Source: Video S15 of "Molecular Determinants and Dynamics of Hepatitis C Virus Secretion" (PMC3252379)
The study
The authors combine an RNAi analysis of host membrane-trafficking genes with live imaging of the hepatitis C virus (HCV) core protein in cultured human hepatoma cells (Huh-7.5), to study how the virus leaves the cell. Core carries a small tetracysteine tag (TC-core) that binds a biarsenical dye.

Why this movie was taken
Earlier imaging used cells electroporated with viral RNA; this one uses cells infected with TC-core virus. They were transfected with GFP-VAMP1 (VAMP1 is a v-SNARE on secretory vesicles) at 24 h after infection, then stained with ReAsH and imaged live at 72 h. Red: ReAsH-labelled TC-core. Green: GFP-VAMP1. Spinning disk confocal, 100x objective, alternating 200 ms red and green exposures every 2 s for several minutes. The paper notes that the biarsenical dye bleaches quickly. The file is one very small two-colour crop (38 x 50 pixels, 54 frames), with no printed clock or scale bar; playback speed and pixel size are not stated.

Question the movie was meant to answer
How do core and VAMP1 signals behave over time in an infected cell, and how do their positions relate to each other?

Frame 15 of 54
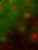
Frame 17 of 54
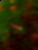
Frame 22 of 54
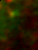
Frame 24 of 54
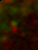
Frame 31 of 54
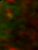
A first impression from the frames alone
The carrier seems to keep one polarity through reversals: its core tail points the same way whichever direction it last travelled. Frames: at rest, the dim core extension lies on the side facing the top of the crop (up, or up and left), and VAMP1 sits over the opposite, brighter end. This holds after downward runs (26-28, 38-43) and after upward runs (31-32). The tail therefore trails on some runs and leads on others. Motion smear would follow travel, and a pulled tubule that relaxes should trail. Inference: the carrier is a lasting asymmetric structure, such as a tubule with VAMP1 at one end or two joined compartments, that moves back and forth without turning over. Motors at both ends, or one polarised motor-bearing end, could do this. Fast frames 24-25 and 37 show core on the other side of VAMP1, which sequential exposure could explain. The small fixed sideways VAMP1 offset is probably misregistration and is not part of this evidence.

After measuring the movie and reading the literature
One viral carrier reverses without turning around
One short, rod-like carrier of hepatitis C core protein showed its brighter end on the same side in all 22 measurable frames while it moved back and forth, although only this one carrier was seen and the cause is untested.

Video S15 follows one HCV core carrier for about 30 frames. The first reader saw a dim tail that always faced the top of the crop. In the core channel alone this holds. The carrier is a rod about twice as long as other core puncta in the field, which are symmetric along the same angles. A two-lobe fit finds the lower lobe brighter in 22 of 22 usable frames, whatever the starting values or assumed spot size. Equal-lobed synthetic rods in this movie's own background gave that result 33% of the time. The tail is longer on the upper side in 21 of 22 frames.

Polarity does not follow travel. Asymmetry is unrelated to velocity (Spearman -0.03) and stays positive in 7 upward and 6 downward frames. On the sideways track in 17-19 the dim end leads going left and trails on the return. Lobe separation is the same moving and at rest, 5.1 and 4.9 px (p 0.79). This argues against smear and against tug-of-war stretching, which lengthens reconstituted vesicles at pauses.

The VAMP1 part is weaker. Green lies 1.8 px right and 1.0 px below core in slow frames, and a near-round carrier in Video S10 shows 1.75 and 0.4 px. Most of the apparent VAMP1 cap is therefore likely a channel shift. After that correction VAMP1 is a round spot nearer the bright lobe. A body-fixed offset is not significant, and this movie's own cross-correlation does not confirm the S10 shift. The swap in 24-25 and 37 fits sequential exposure.

The limits are plain. This is one carrier. Of about six reversals, three are bracketed by consecutive usable frames, one only by hand-set fits at the crop edge, and two pass through unusable frames. Carriers in S10 and S7 are compact, so it repeats in 0 of 2 usable movies. The axis covers less than 70 degrees. No marker shows whether the rod is a tubule, a joined pair, or another stained organelle, and the motor models have no test here: opposing motors anywhere on a rod would look alike.

The source paper reports reversals and likely opposite motors, but not shape or polarity in the passages and figures read. The nearest opened paper tracks leading and rear ends of rod-like mitochondria. What is left as new is one core carrier with unequal ends that keeps its polarity: real, modest, and of a familiar kind.

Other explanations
1. Motion smear (under 3%). Against: same lobe separation moving and at rest (p 0.79); asymmetry unrelated to velocity.
2. Aberration or display ghost (about 4%). Against: control puncta symmetric at the same angles. Not closed: controls are elsewhere in the crop and the axis range is limited.
3. Tug-of-war stretching (about 5%). Predicts longer at pauses; the fitted sigma is if anything longer when moving (3.92 against 3.45 px, p 0.26).
4. Two unlinked vesicles on one track (about 8%). Against: separation stays 4.4-6.0 px across the run.
5. Turned over and back unseen in gaps (about 5%). Frames 16, 33-36 and the crop edge allow it; three reversals in consecutive usable frames do not suggest it.
6. Different objects before and after frame 16, or around 33-36: identity is inferred from shape and VAMP1 partner; dropping 14-15 still leaves 20/20.
7. VAMP1 at the extreme end: not supported; mostly channel shift. VAMP1 on the bright half rather than the dim half is likely but relies on a shift borrowed from S10; masked cross-correlation in this movie peaked at 0,0 with a weak score and does not confirm that shift. With no correction VAMP1 would lie further toward the bright end, so the dim lobe is the unlikely place either way.
8. Core on the other side in 24-25 and 37: fits sequential exposure (lag -0.17 +/- 0.03 of the step).
9. A ReAsH-stained mitochondrion or other rod: cannot be excluded.

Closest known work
Nearest: PMC6013701 (opened in passages), rod-shaped mitochondria tracked by leading and rear tips in both directions. Same: elongated cargo moved both ways lengthwise. Differs: organelle, length changes in retrograde runs, and polarity through reversal not reported in the passages read.
PMC10662051 (opened): reconstituted vesicles reverse and elongate at pauses; our rod does not.
PMC7710357 (opened): on Rab6 vesicles kinesin shifts from front to middle or back when direction reverses; a motor offset of tens of nm, not a cargo axis.
PMC3197604 (opened): live core puncta on microtubules; no elongated moving carrier in the passages read.
PMC10411793 (opened): ApoE/CD63 and HCV puncta in hepatoma cells; no polarity.
PMC3252379 (source): reversals, no shape.
Left as new: one HCV core carrier with a bright and a dim lobe that keep their sides through reversals.

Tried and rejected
Went against or did not support the reading: half-sum ratio about the fitted centre put more light on the upper half in only a few frames (0.69-1.43), because the dim lobe is farther away but weaker and the centre shifts toward it; third-moment skew was small, -0.38 to +0.02 in the usable frames; the shape does not repeat in S10 or S7; the body-fixed VAMP1 term was not significant, and cross-correlation of this movie with the carrier masked peaked at 0,0 (0.10-0.22), not at the S10 shift. Frame 39 has no longer upper tail (-0.5 px); frames 17 and 39 are within the equal-lobe null.
My first two-lobe fit started with a brighter lower lobe, a possible bias; repeating with equal and reversed starts gave the same 22/22.
Frames 16 and 33-36 could not be used; hand-set fits at 13 and 26-28 agree with the reading but are not counted. Literature searches found no direct match.

